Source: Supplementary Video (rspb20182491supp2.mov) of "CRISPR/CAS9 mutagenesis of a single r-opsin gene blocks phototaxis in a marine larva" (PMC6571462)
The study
The authors map where opsin genes are expressed in swimming larvae of the annelid worm Capitella teleta, mutate one rhabdomeric opsin gene (Ct-r-opsin1) with CRISPR/CAS9, and test how larvae behave towards light. The larvae have a pair of simple eyespots.

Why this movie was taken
It illustrates the larval behaviour that the study examines. The larvae are probably unmanipulated, but the caption does not give genotype or treatment. Single greyscale view with no fluorescent marker; larvae appear as small pale ovals. In the described assay, up to 10 larvae in a 15 × 15 × 4 mm glass cuvette are filmed from above through an infrared filter at 90 frames per second; they are dark adapted for at least 1 min, then a shutter is opened for 1 min to admit white LED light from one side. More than 10 larvae are visible here, so the set-up may differ. Light position, shutter timing, playback speed and scale are not given for this file.

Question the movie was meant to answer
How do the larvae swim and distribute themselves in relation to a light source?

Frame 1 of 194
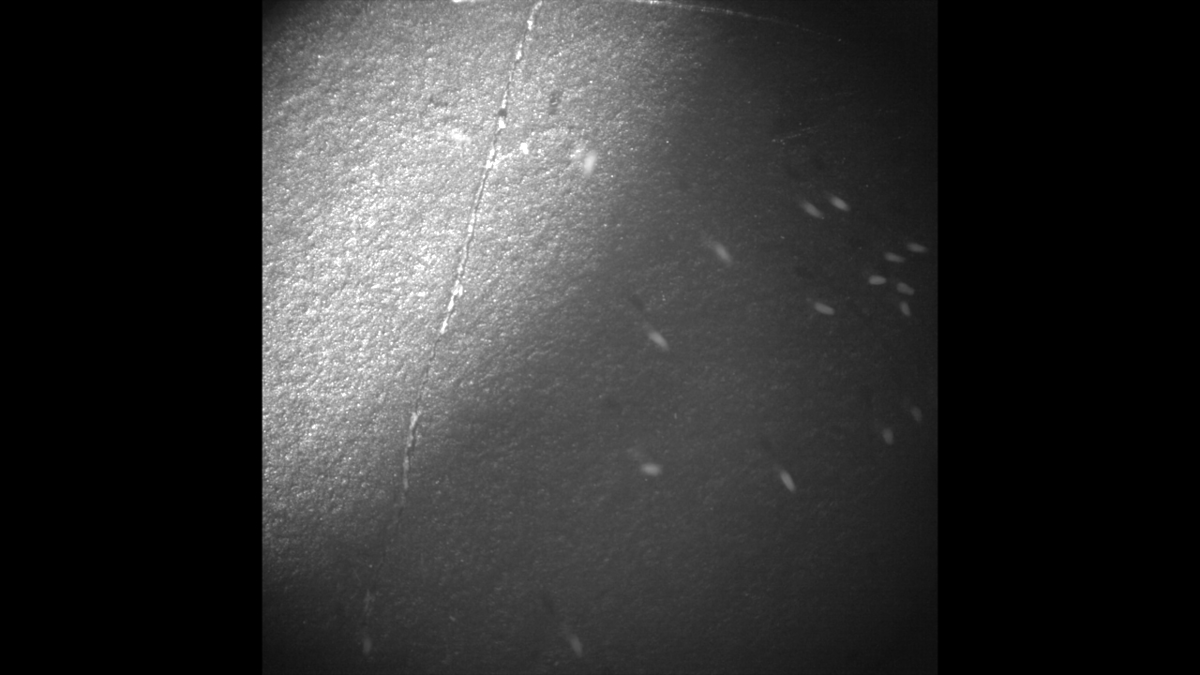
These are swimming larvae of *Capitella teleta*, each a small ciliated animal with a head bearing two eyespots. From other work, the larvae are yolk-fed and swim with two ciliary bands, the prototroch behind the head and the telotroch near the tail, rotating about the long axis as they advance. Each eyespot pairs a photoreceptor cell with a shading pigment cell, so the light it receives depends on the animal's heading; rotation probably lets the larva sample direction and correct its course. Rhabdomeric opsins such as Ct-r-opsin1 are candidate light sensors for this steering, and late larvae are known to swim toward light. The movie asks whether that steering shows in their paths and distribution.

At this moment roughly 17 larvae are discernible, unevenly spread. About eight are gathered toward one side of the dish, in the dimmer area, while others are scattered singly. Many elongated bodies share a similar oblique axis, consistent with a common heading, but front and rear cannot be told apart and one frame shows no movement. The gathering could reflect phototaxis already under way, a wall effect or chance. The bright patch may be imaging illumination rather than the stimulus, and its glare could hide larvae, so avoidance of light cannot be inferred.

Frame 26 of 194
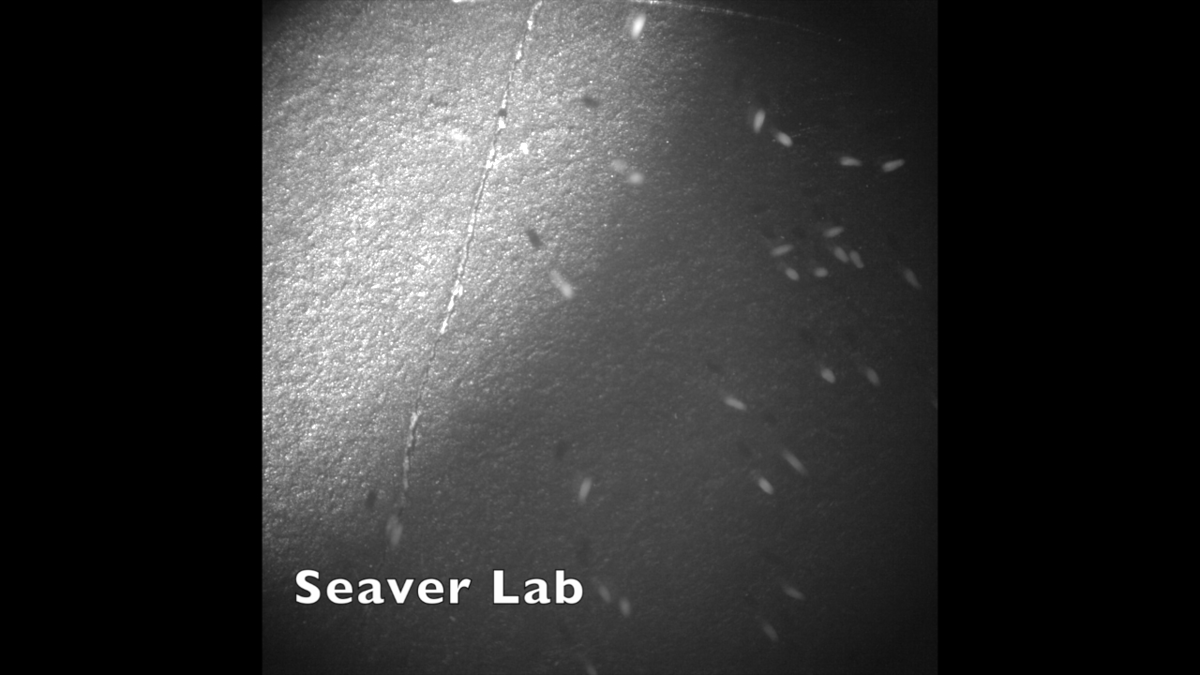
Most larvae are now swimming the same general way, from the dim side toward the brighter side, so the group seen earlier was not simply resting at a wall. Bodies lie roughly along their paths, with small swings in heading as expected of ciliary, rotating swimmers. More larvae enter from the dim edges, bringing the visible number to about 24, while the loose cluster advances somewhat more slowly than several single larvae.

One larva crosses in nearly the opposite direction throughout. It slows late in the interval and its body swings onto the common oblique axis, but it still moves away from the bright side, so it has not corrected its course toward the others. Its persistence argues against bulk water flow carrying them all.

The shared heading fits positive phototaxis, probably with the eyespots biasing ciliary steering. However, the larvae's shadows on the floor fall ahead of most of them, so the bright patch cannot be assumed to mark the stimulus source.

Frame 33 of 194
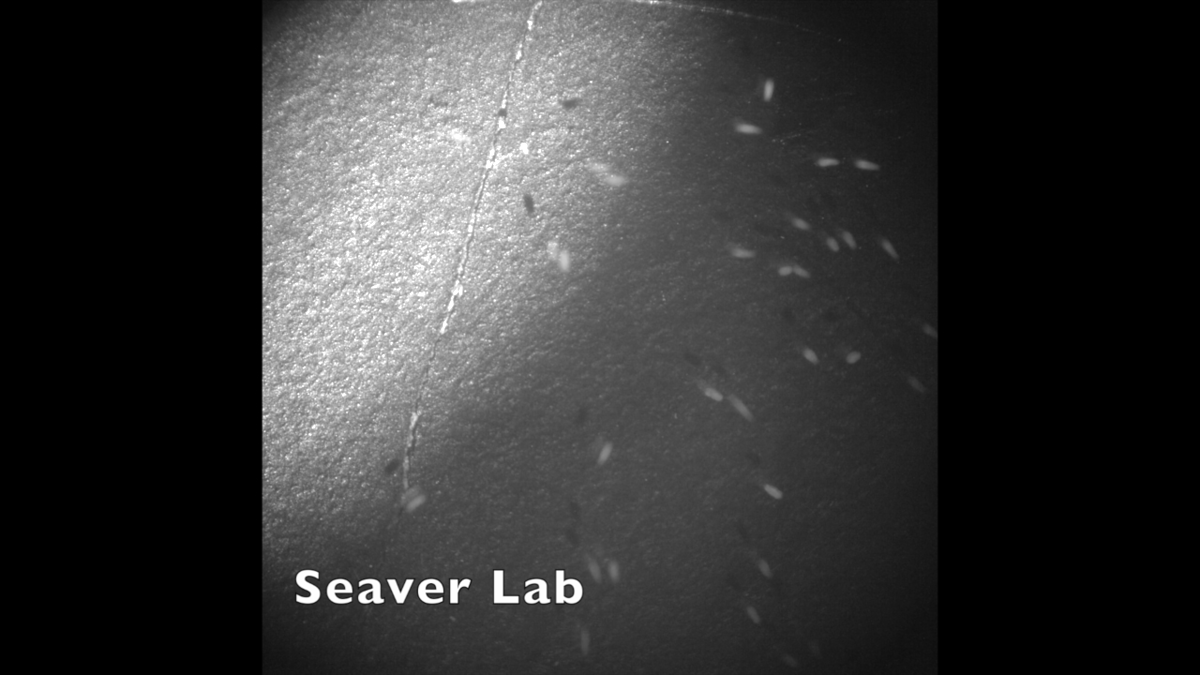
The larvae keep swimming, each under its own ciliary propulsion, and the shared heading persists but is looser than a single common axis. Those on the dim side still advance toward the bright side, while several already nearer it travel along the light-dark boundary or angle slightly back, and one leaves the field. "Toward the brighter side" therefore fits only part of the population, further evidence against treating the bright patch as the goal.

Two close neighbours diverge by nearly a right angle, and one larva streaks past another that barely moves, so bulk flow is unlikely to carry them all. Several bodies swing across their line of travel, and one in the brighter area goes from compact to elongated, as if pitching level. These swings fit helical swimming, which probably lets the eyespots sample light from changing directions. More larvae enter from the dim side, but faint twins moving in step with some bodies are probably reflections, so counts are approximate.

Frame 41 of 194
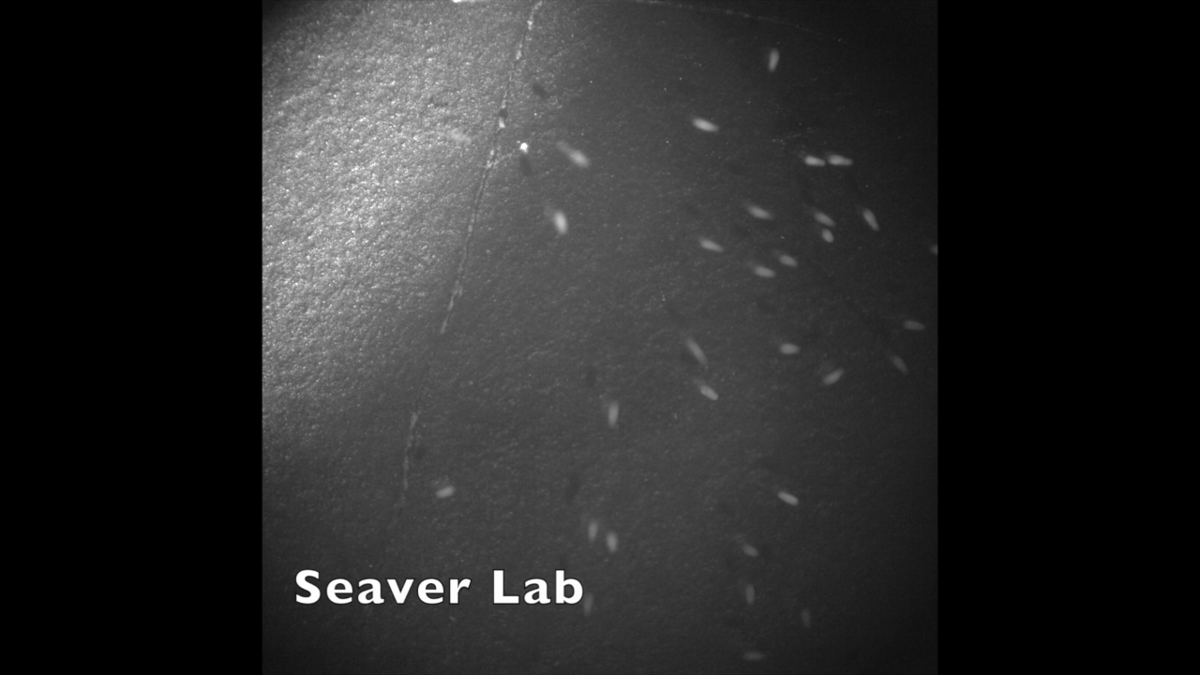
Most larvae hold their course while the lighting around them changes, so this interval shows continued swimming rather than a clear new response. The bright area shrinks progressively toward the side most larvae were already approaching, as if a lamp were being moved or re-angled. Because their heading predates the change, it cannot be a reaction to it, and whether this beam is the stimulus or imaging light remains unknown.

The larvae do not share a single bearing: those in the loose cluster advance toward the bright side, while several others travel more nearly parallel to one another along the dim area. One overtakes a neighbour that hardly advances, and another, formerly at the patch edge, swings round and swims away from it. Its turn begins as dimming is only starting, so light avoidance is not established.

If the eyespots detect this shift, ciliary steering probably needs some time, perhaps several body rotations, to alter the path. A later coordinated turn would be stronger evidence for phototaxis.

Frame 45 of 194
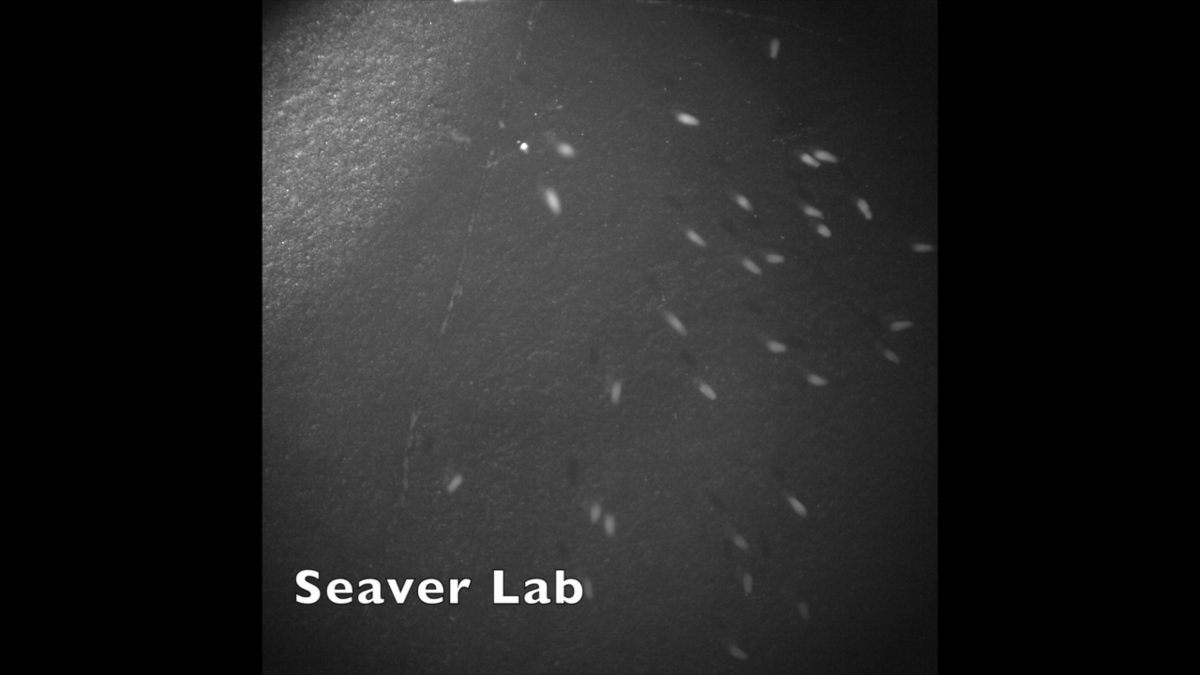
Most larvae keep their course as the bright area retreats further and dims, so the population shows no stop, scatter or coordinated turn yet. Their headings are not parallel: larvae on the dim side move across the dish toward the receding light, while those in the middle travel more along the dim area, with the two courses roughly 60° apart. Paths that lean inward like this could reflect eyespot steering toward a nearby source, but wall effects or independent headings could also produce them.

Individuals still differ. One larva covers roughly twice the distance of most others while its close neighbour hardly moves, and another swims almost opposite to the majority, so a phototactic bias, if present, is not uniform. The larva that had turned away from the patch edge bends its path part-way toward the line of the middle larvae but does not head back to the patch, so whether it is avoiding that light remains open.

One larva's body tilts from one side of its path to the other while it advances almost straight, which supports helical ciliary swimming.

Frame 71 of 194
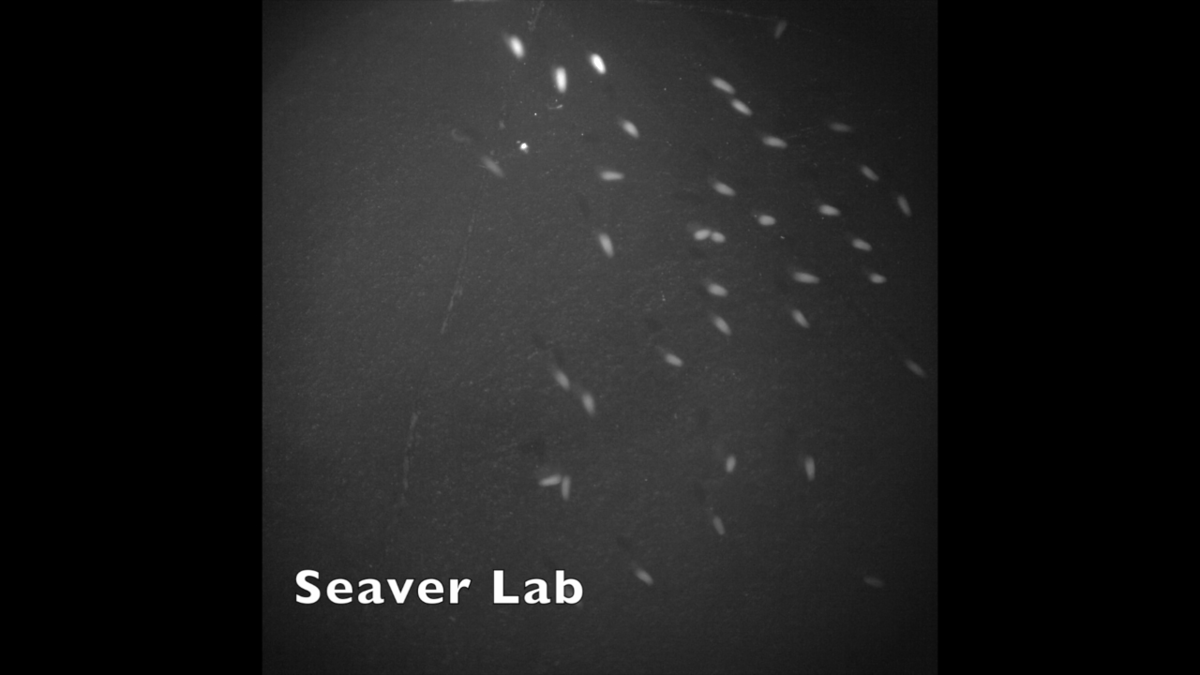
The larvae keep steering along converging courses after the bright patch fades away by about the middle of this interval, so that patch is not needed to maintain their heading. Larvae from the dim side move diagonally across the dish while those in the middle swim more nearly along it. Both streams lean toward the same end, and more larvae follow, bringing the number above 35. This strengthens the case for eyespot-guided ciliary steering toward a source beyond that end, although a wall effect or other cue remains possible.

Three leaders bunch near that end and look much brighter. They are probably entering stronger side light, not changing physiologically, which hints at where a lamp lies but does not identify the stimulus.

The bias is still not universal. The larva that had left the patch edge arcs on against the main stream, another swims almost opposite to the majority throughout, and a third hardly moves until late. With no coordinated stop or reversal and no general slowing, the larvae show no clear response to the patch's loss.

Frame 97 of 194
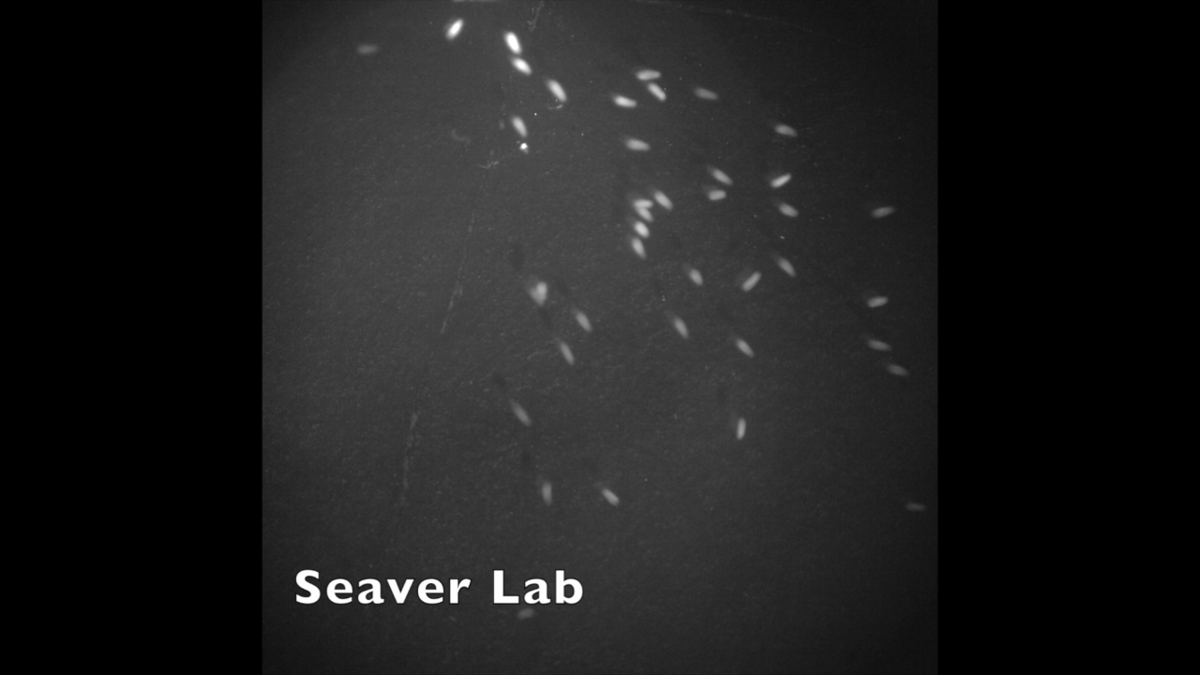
The larvae continue as a converging stream toward the same end, and recruits from the dim edges bring the number visible to nearly 40. A loose row in the middle tightens until several animals swim almost side by side. Animals arriving from separate paths fit a shared directional cue read by the eyespots, although guidance by walls or by neighbours is not excluded.

New arrivals near the far end also become brighter, supporting the idea that the earlier leaders had entered stronger side light. A faint larva passing nearby stays blurred and dim, probably because it swims at another depth.

Reaching that end does not stop them. One leader swims out of view, while another slows, turns along the margin and begins to angle back, perhaps because of a wall or altered steering near the light. On the outer flank, two larvae also bend away from the stream's line while close neighbours keep going, so course changes remain individual. Lasting accumulation at the end is not yet shown.

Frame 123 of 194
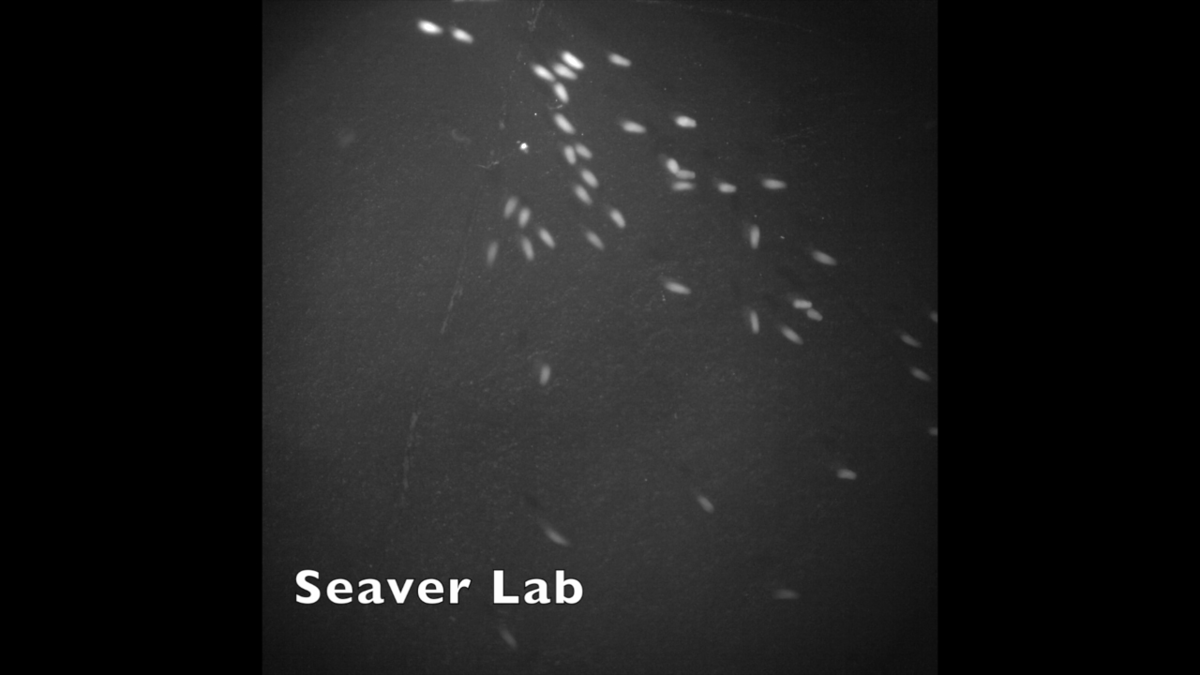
The larvae keep converging, and most now occupy the half of the dish nearest the end they are approaching. The middle row has stretched into a loose file aimed at that end, with bodies lying roughly along it, while the flanks draw inward. This directional sorting fits eyespot-guided ciliary steering toward a source beyond that end, although following neighbours or walls is not excluded.

Arrival still does not become lasting accumulation: two leaders swim out of view and two others bend along the margin. The larva that had begun to angle back keeps swimming away and fades steadily, which supports the view that brightness reports local lighting, though a change in depth could add to it.

Individuals still steer independently. Toward the rear, one larva swims against the stream throughout, its body swinging from side to side, and another on the outer flank veers out of line. These exceptions make passive transport by water unlikely, and they show a population bias rather than a uniform response.

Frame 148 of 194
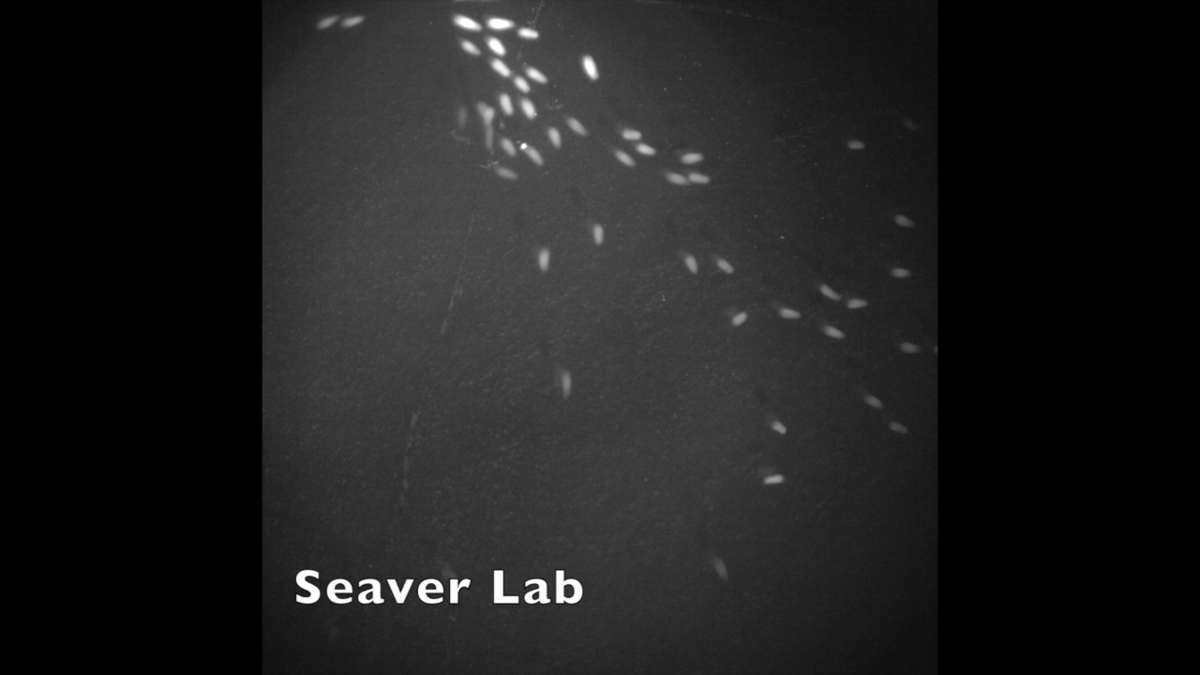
The larvae are now crowding near the end they have been approaching: the middle file catches up with the leading group while the flanks draw in and more recruits enter, for nearly 50 visible. Crowding grows partly because front-runners stop advancing and swim along the margin while followers still arrive, so it need not mean that larvae settle there.

The two leaders swim along the margin one behind the other, then angle back and dim, repeating the earlier larva's route. A shared turn could reflect a wall, or eyespots receiving light from a new angle once the larvae have passed the brightest zone; the frames cannot separate these.

Courses remain individual. One flank larva swings from crossing the dish to pointing straight at the margin beside the crowd, brightening as it goes, so it does not simply follow its neighbours. A rear larva keeps swimming against the stream; its path bends, but it comes no nearer the end. Such active turns rule against passive drift and are compatible with eyespot-biased ciliary steering, though the light source remains unseen.

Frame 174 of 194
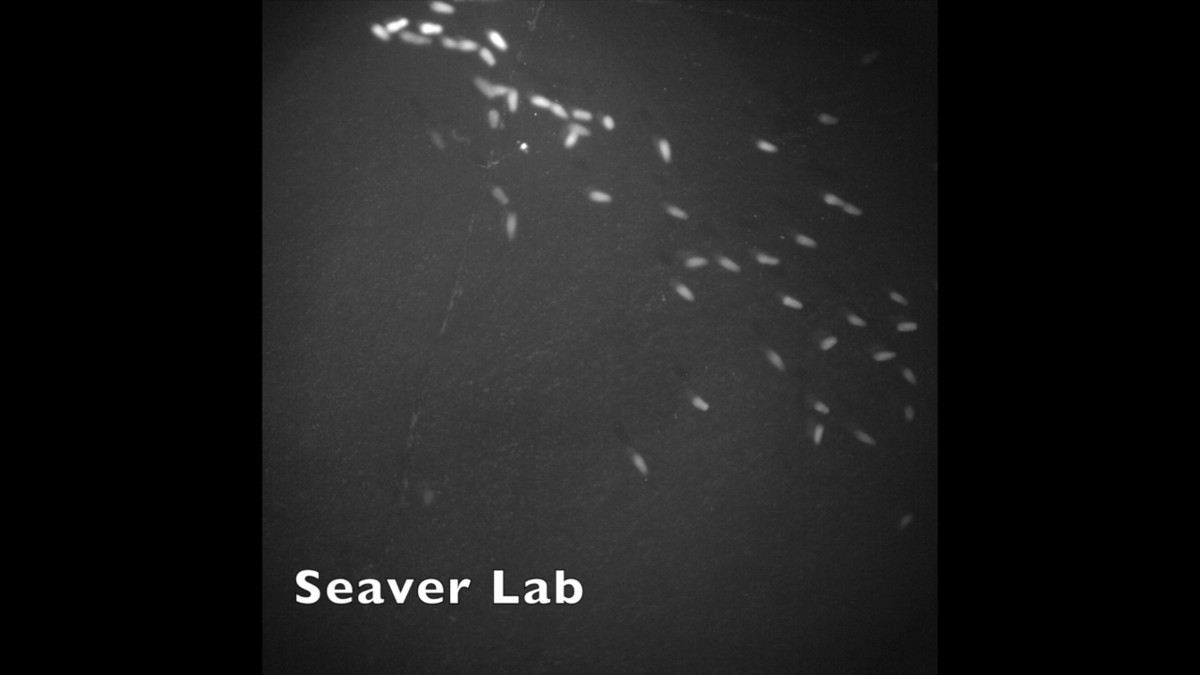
The larvae keep converging, and their crowd near the end is a moving one: about nine leaders now file along the margin, most bodies lying nearly parallel to it, while one bright larva swims straight out of view. A gap opens behind them, and slower followers bunch into a second group. The earlier pair of leaders continues along the margin and fades. This looks like redirection on arrival, probably by a wall or by light reaching the eyespots from a new angle, rather than settlement.

New recruits bring about 50 larvae into view, mostly from the dim side. Well behind the crowd, two neighbours cross paths and separate, one joining the second group and the other moving to the outer flank, so following alone does not explain their courses. The rear larva that had swum against the stream keeps on until about the middle of the interval, then turns through roughly a right angle and begins to gain on the end, though its new course still points well to one side of it. This is the clearest single course change yet. It fits eyespot-biased ciliary steering, although the light source remains unseen.

